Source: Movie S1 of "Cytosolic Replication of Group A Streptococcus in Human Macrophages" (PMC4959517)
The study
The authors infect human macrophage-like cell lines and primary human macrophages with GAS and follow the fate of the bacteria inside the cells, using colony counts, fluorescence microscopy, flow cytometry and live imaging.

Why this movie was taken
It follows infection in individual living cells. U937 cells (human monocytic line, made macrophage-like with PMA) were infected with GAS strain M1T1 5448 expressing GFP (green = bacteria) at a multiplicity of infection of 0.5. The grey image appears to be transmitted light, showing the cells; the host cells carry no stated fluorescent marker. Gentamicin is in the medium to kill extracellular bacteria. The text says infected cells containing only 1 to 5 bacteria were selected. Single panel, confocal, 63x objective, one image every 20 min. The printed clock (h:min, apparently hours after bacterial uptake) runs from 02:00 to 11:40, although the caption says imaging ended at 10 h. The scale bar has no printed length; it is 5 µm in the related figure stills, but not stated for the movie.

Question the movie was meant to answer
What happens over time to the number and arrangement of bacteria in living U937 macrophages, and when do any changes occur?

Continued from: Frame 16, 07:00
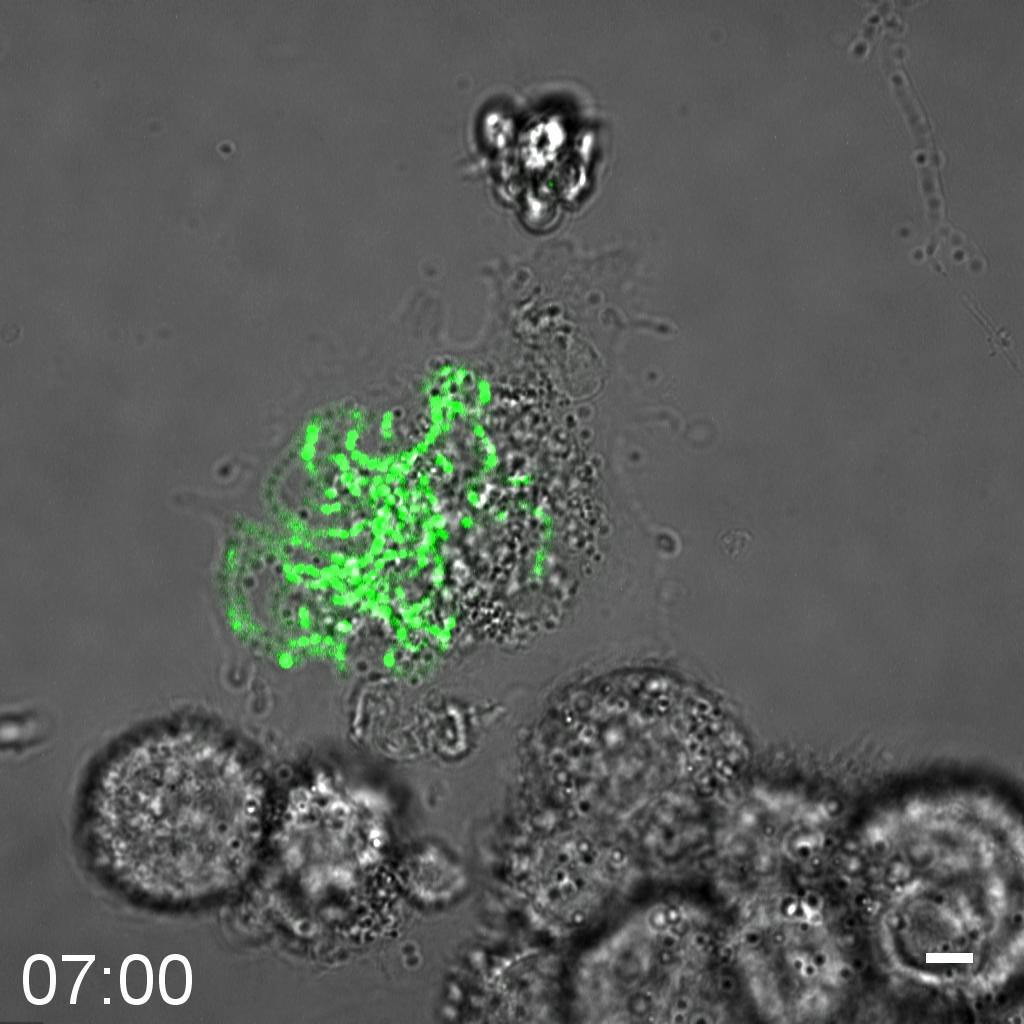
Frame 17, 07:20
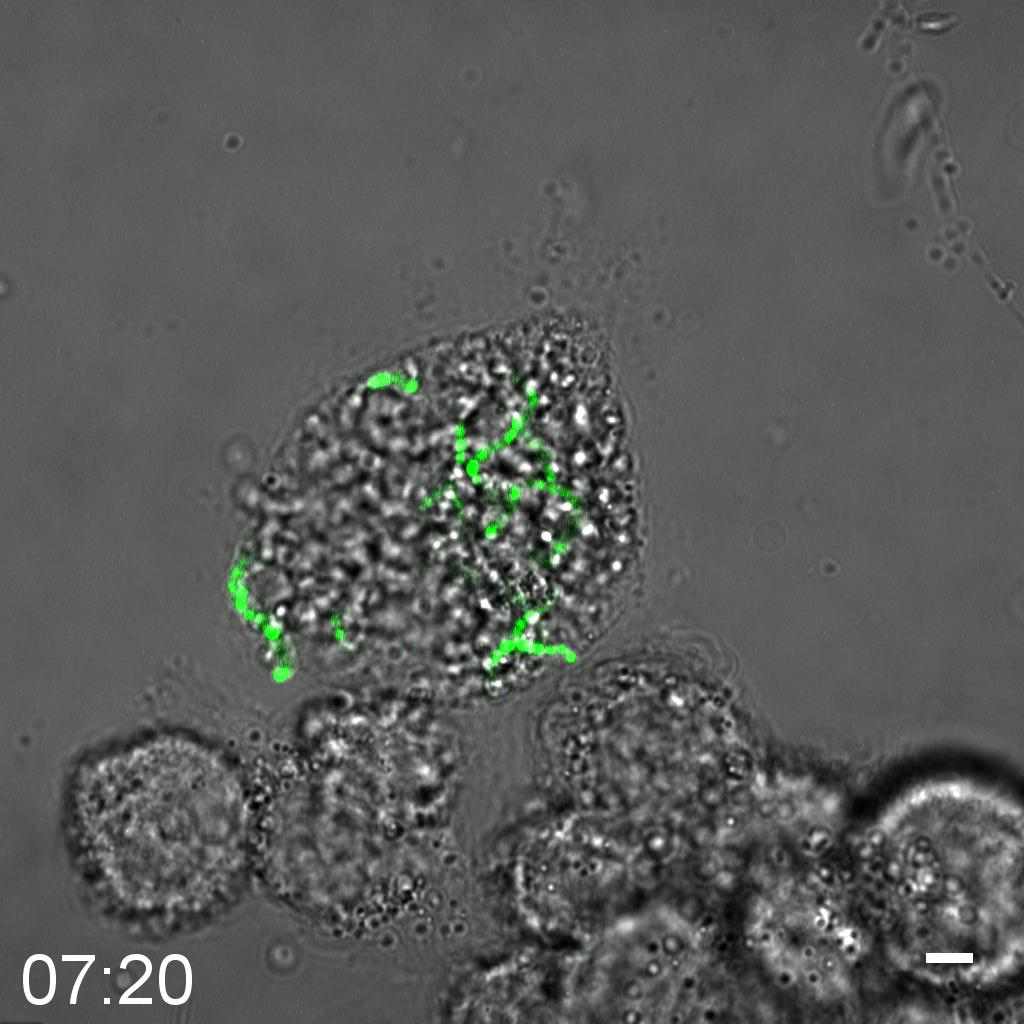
The macrophage changes abruptly: its separate bulges merge into one broad, smooth-edged body, slightly larger than before, with coarse granules throughout. The ruffled patch disappears and the upper lobe leaves only scattered small vesicles. Rounding up or swelling could each do this. In a companion movie of the same infection, a macrophage also lost its ruffles and rounded while it still held its cytosolic galectin-3 label, and lysed soon after, so this shape does not by itself mean that the membrane has failed. The contents here stay together, so open lysis is not shown.

Most of the dense GAS mesh drops out of view, leaving a few thin chains deeper in the body, one at its lower border and short groups near the opposite margin. Degrading so many cocci within 20 minutes seems unlikely. The peripheral chain keeps its place and bright end coccus but is now sharper, so the cell and focal plane have shifted relative to each other, and much of the mesh probably lies above or below. Gentamicin entering a leaky cell, or GFP loss from damaged cocci, remains possible, so this is not yet evidence of clearance.

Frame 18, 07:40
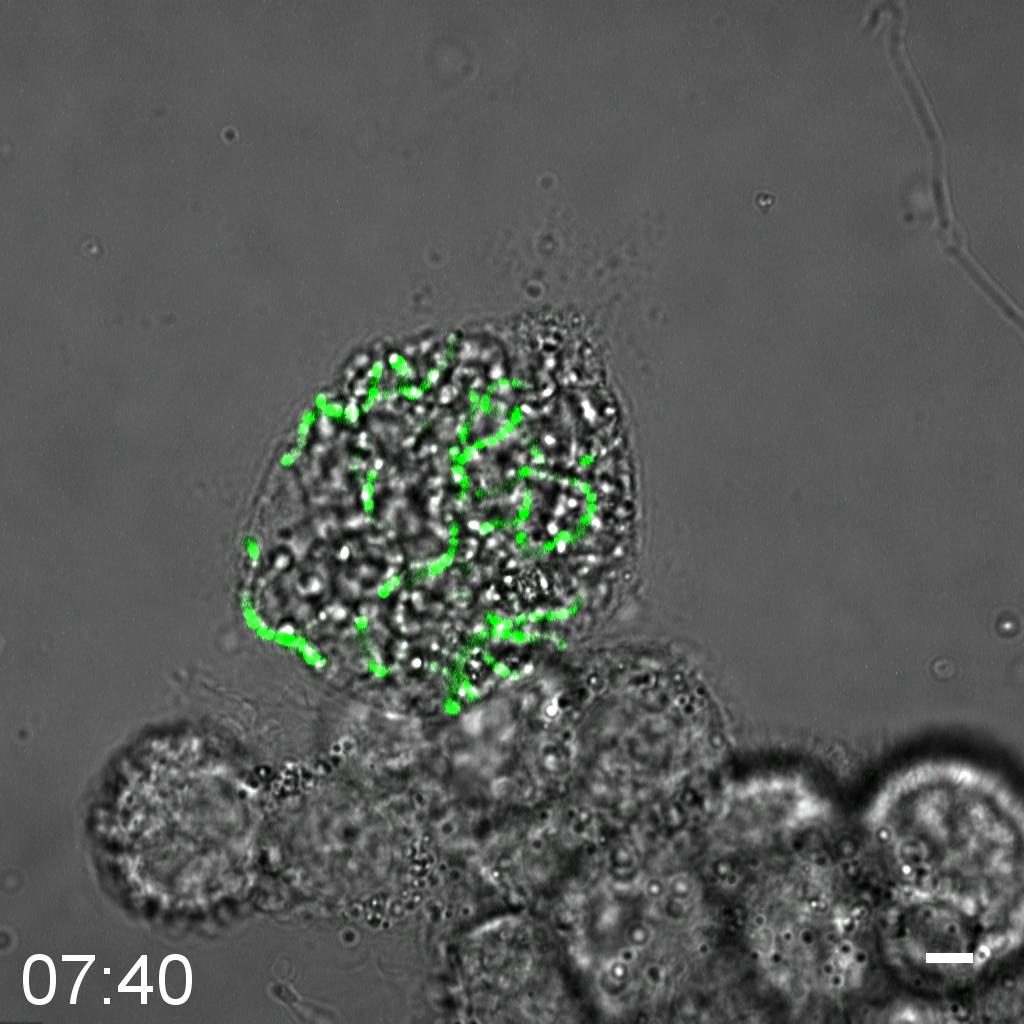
The GAS were not cleared: their chains reappear throughout the macrophage, so the loss at 07:20 was mainly a focal effect. The forked central chain, the loop beside it and the lower-border cluster can still be recognised, now with more beads in focus and more branches or crossings. Chains also run along the upper border and through the middle, where few were visible before. Division probably adds some cocci, but 20 minutes is too short for it to explain such a gain.

Chains this widely spread through the granular cytoplasm make one tight phagosome unlikely. Cytosolic growth fits well, though several enlarged vacuoles or chains lying on the surface could look similar. The peripheral chain now follows the macrophage's edge, as if held against it.

The macrophage is slightly more compact, with a lobed upper border, which weakens the idea of progressive swelling. Its contents remain together, but its viability is uncertain without a lamella. Neighbours now press against its lower side and show no clear GFP, so there is no visible spread to them.

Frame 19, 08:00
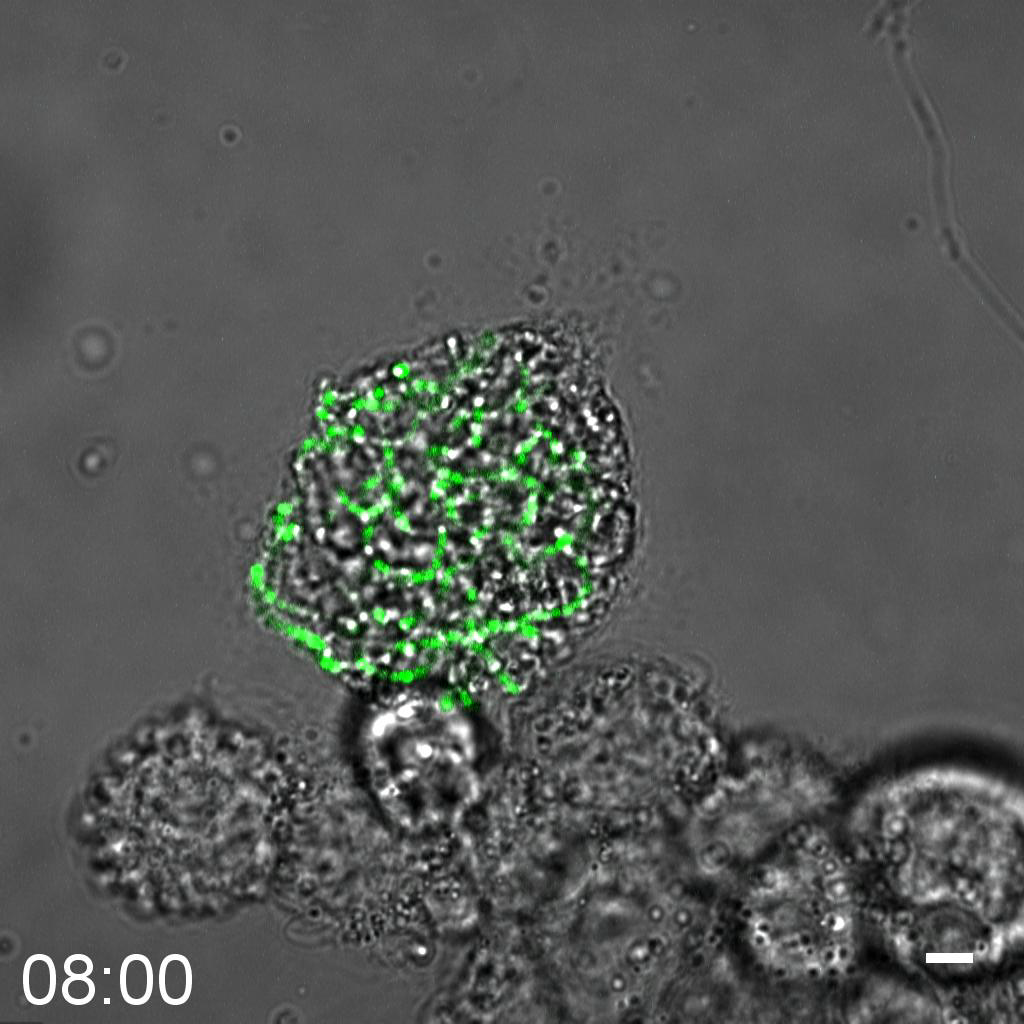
The GAS now form a fine network through nearly the whole macrophage. The lower-border cluster of 07:40 has opened into a long beaded chain that crosses the cell and turns up along its far side. The peripheral chain reaches further along the lower margin, by growing or by lining up with a group already there. New segments fill the middle, where gaps remained. GFP in focus is about a fifth higher than at 07:40, which division could supply, but still below its level at 07:00, when the cell was flatter. Spread into the remaining cytoplasm is therefore clear, whereas net growth since 07:00 cannot be shown from one focal plane.

The macrophage is slightly more compact and more uniformly granular, and shows no lamella. Some bright granules probably are cocci themselves, since many coincide with GFP. Chains still stop at the cell's outline, so its contents are held together, though this does not prove that its membrane is sealed or that it is alive.

A small, refractile round cell now sits against the lower border. The few cocci at the contact lie where the cluster's tip was before, so they are not evidence of transfer.

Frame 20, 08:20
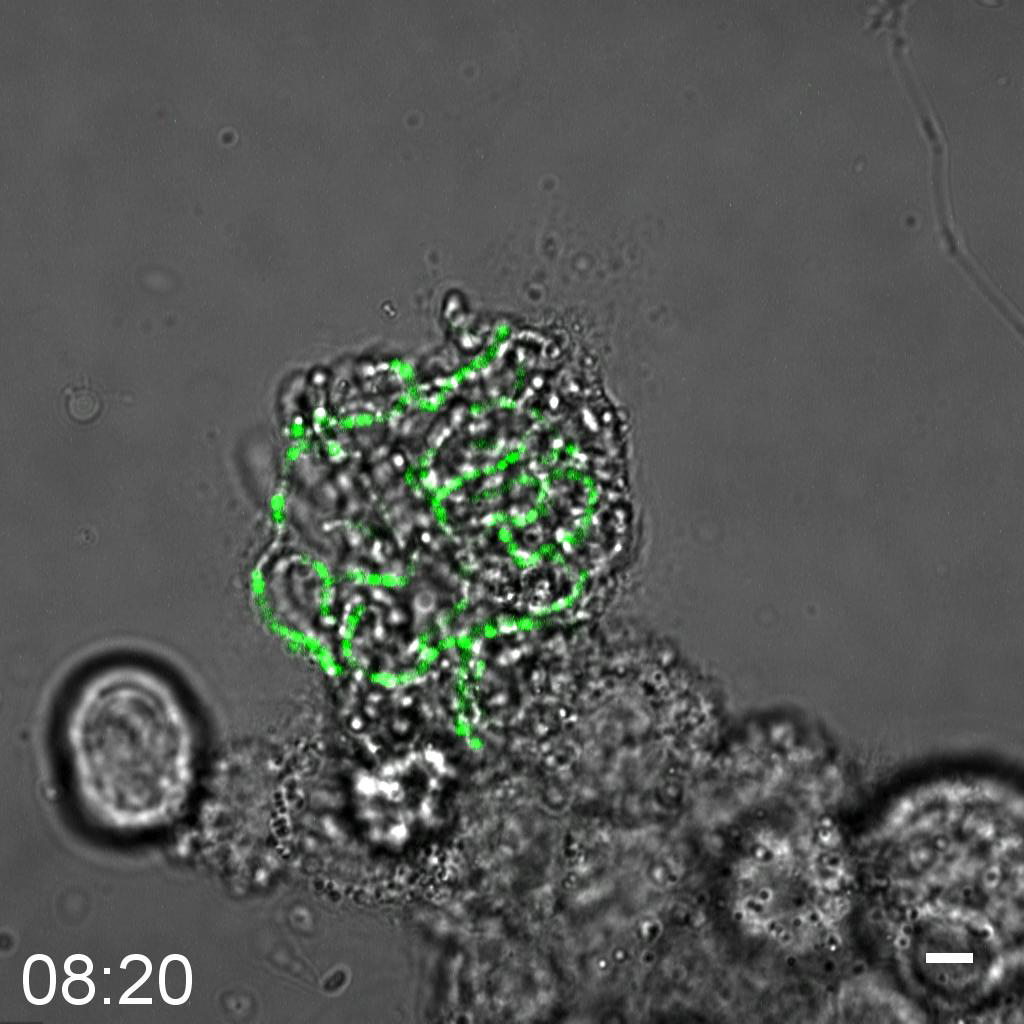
The macrophage's contents are thinning and pulling apart around the GAS, so its cytoplasm now looks depleted or flattened on one side. The packed granules of 08:00 give way there to clear gaps. A small knob projects from the upper border, and a faint smear lies just outside this margin, either an out-of-focus bleb or a stretch of chain outside the focal plane. Membrane damage by streptolysin O could cause this, as could cell death or simple thinning. A thin beaded line, without GFP but continuous with bright cocci, joins parts of the edge; it is probably the peripheral chain itself, so it does not show that the membrane is intact.

The GAS now appear as longer, smoother chains, coiled in the denser half and looping around a clear pocket at the periphery. The peripheral and lower chains keep their courses, so they are rearranged rather than replaced; focus prevents judging net growth.

One chain now extends beyond the former lower border toward the neighbours. It may be emerging or lie within a displaced lobe, so neither escape nor transfer is established. The small refractile cell there now looks crumpled, probably dying, and a larger neighbour has rounded into a smooth, strongly refractile oval, both without visible GFP.

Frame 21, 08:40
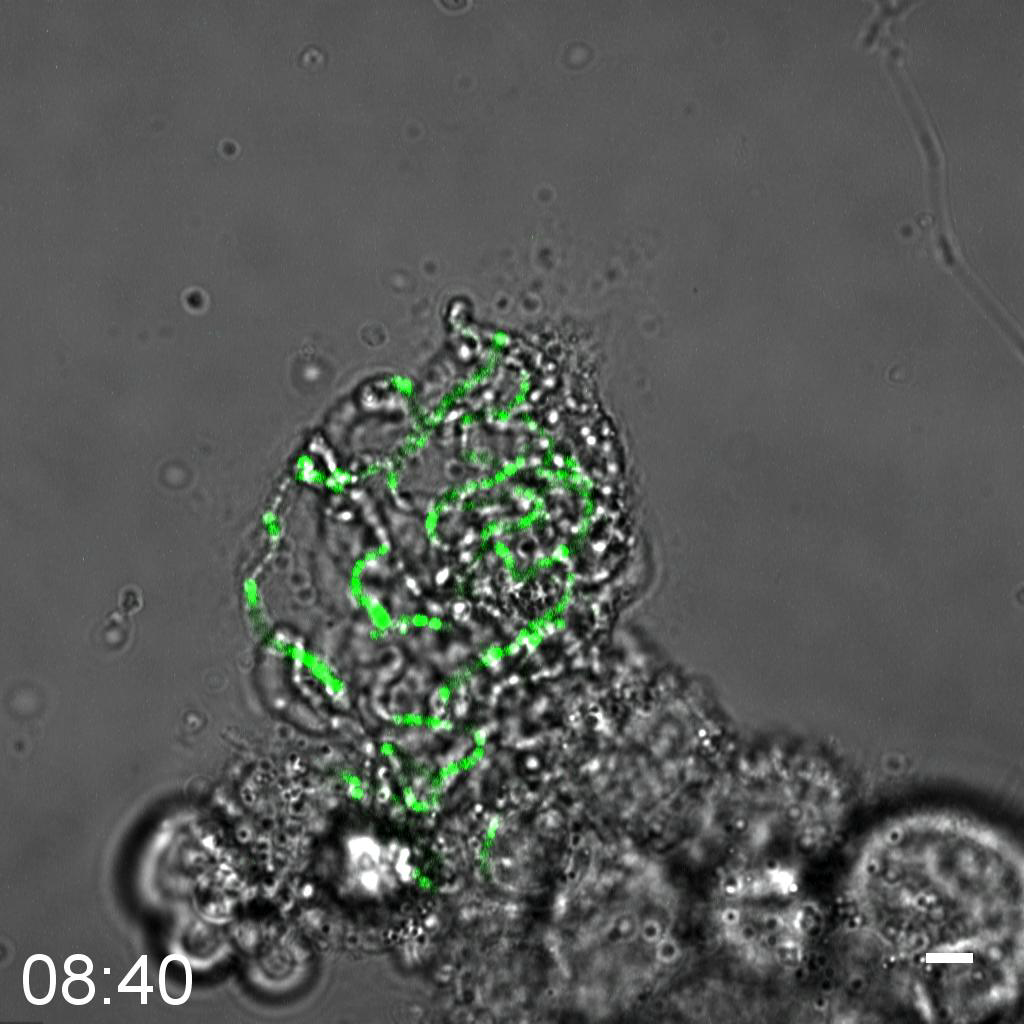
The macrophage now looks like a failing host: the half that was thinning at 08:20 has become a nearly clear, smooth-edged balloon, and granules remain mainly in the opposite half, where one pale bleb bulges from the margin. Water entry through a permeabilised membrane, by streptolysin O or a lytic death pathway, would produce this. In a companion movie of the same infection, a clear dome like this appeared in the same 20 minutes in which the macrophage lost its cytosolic galectin-3 label, which supports a permeable membrane here too, though without such a label it remains inferred.

The GAS chains are stretched across this emptied space and along its edge. Between bright cocci the peripheral chain continues as beads without visible GFP, probably cocci with little of it. Thicker, dark-edged tubes at this margin join such beads and are probably chains arching out of the focal plane rather than blebs. Low GFP expression, gentamicin damage or defocus could explain the dim stretches.

The chain beyond the lower border now forms a V, with separate short groups farther among the neighbours. This strengthens the case for GAS spreading outward as the host fails, though whether they are free, on neighbours or inside them is unclear. The refractile oval neighbour on that side now appears multilobed, perhaps blebbing, without clear GFP.

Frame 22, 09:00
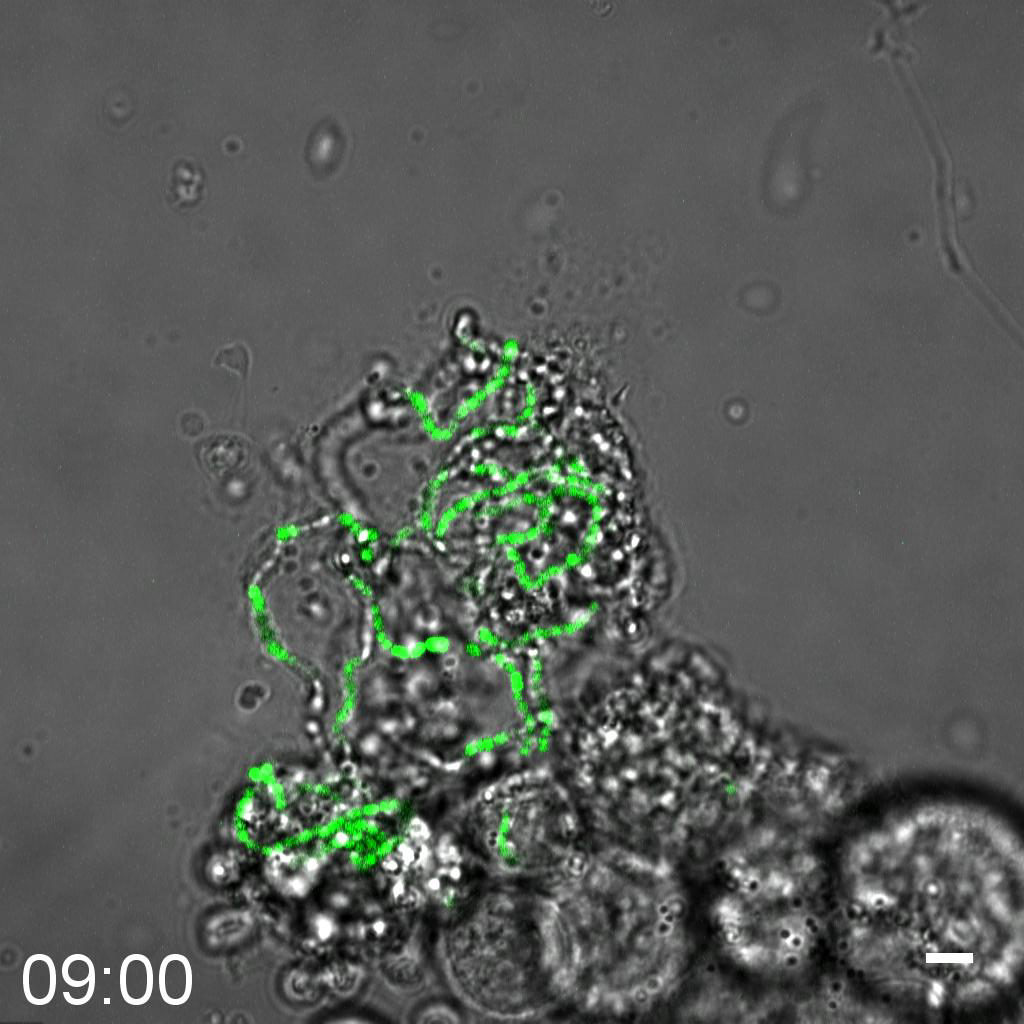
The macrophage's emptied half is opening further: the single balloon of 08:40 has become several clear spaces, while granules stay packed in the opposite half. The outlines of these spaces are largely GAS chains, including a thick, pale band that is probably a chain above or below the focal plane, so how much membrane still closes them is unclear. Further swelling and tearing of a failing membrane would fit, and I see no recovery of spreading. The chain coiled in the granular half keeps almost the same loops, so little growth shows there. Beads with little GFP still link brighter stretches around the spaces, which supports reading them as cocci.

A dense GAS tangle now occupies the granular, refractile debris beside the lower border, where only a few cocci showed before. Division cannot produce that many in 20 minutes, so chains moved in or rose into focus, as several neighbours also sharpened. They could come from this macrophage or from a second infected cell: the spread neighbour that carried a GFP spot until 04:20 lay about here, although no GFP was seen at this place for hours afterwards. Their survival in gentamicin is unknown. The multilobed neighbour there has fragmented into blebs, probably dying. A short chain overlies another round neighbour, but whether it is inside remains unclear.

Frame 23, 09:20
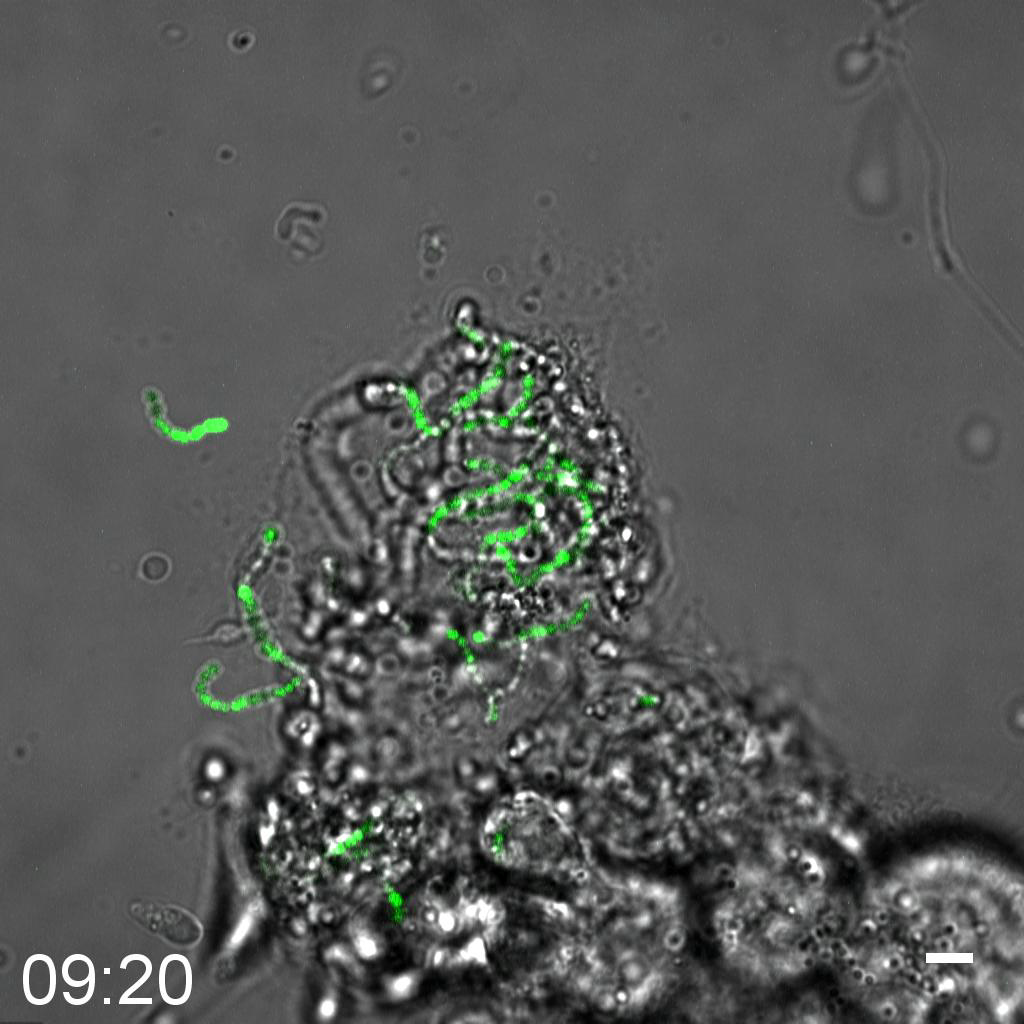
The macrophage's emptied half has now collapsed, probably after rupture: the clear spaces of 09:00 give way to scattered granules and vesicles. The dark-edged tubes among them are probably GAS chains out of the focal plane, since they run without a break into sharp beads and GFP-positive cocci. The peripheral chain keeps its bead pattern but has lost its link to the chains above. A faint line still runs near its tip, perhaps residual membrane. A hooked chain beside it, probably from the other side of the collapsed space, now extends into the medium. This is the clearest sign yet that GAS are exposed as their host fails. A separate bright chain lies well away from the cell; it may have broken off here, but its origin was not seen.

The coil in the granular half barely moves, held by remaining cell material, and shows no clear growth. Several beads there and in the lower chains remain visible in transmitted light with little GFP. Gentamicin reaching cocci through a leaky host would fit, but a confocal GFP slice is thinner than the transmitted-light image, so a small height difference could do the same. The tangle in the neighbouring debris shrinks to two short segments, by dispersal, defocus or GFP loss; death is unproven.

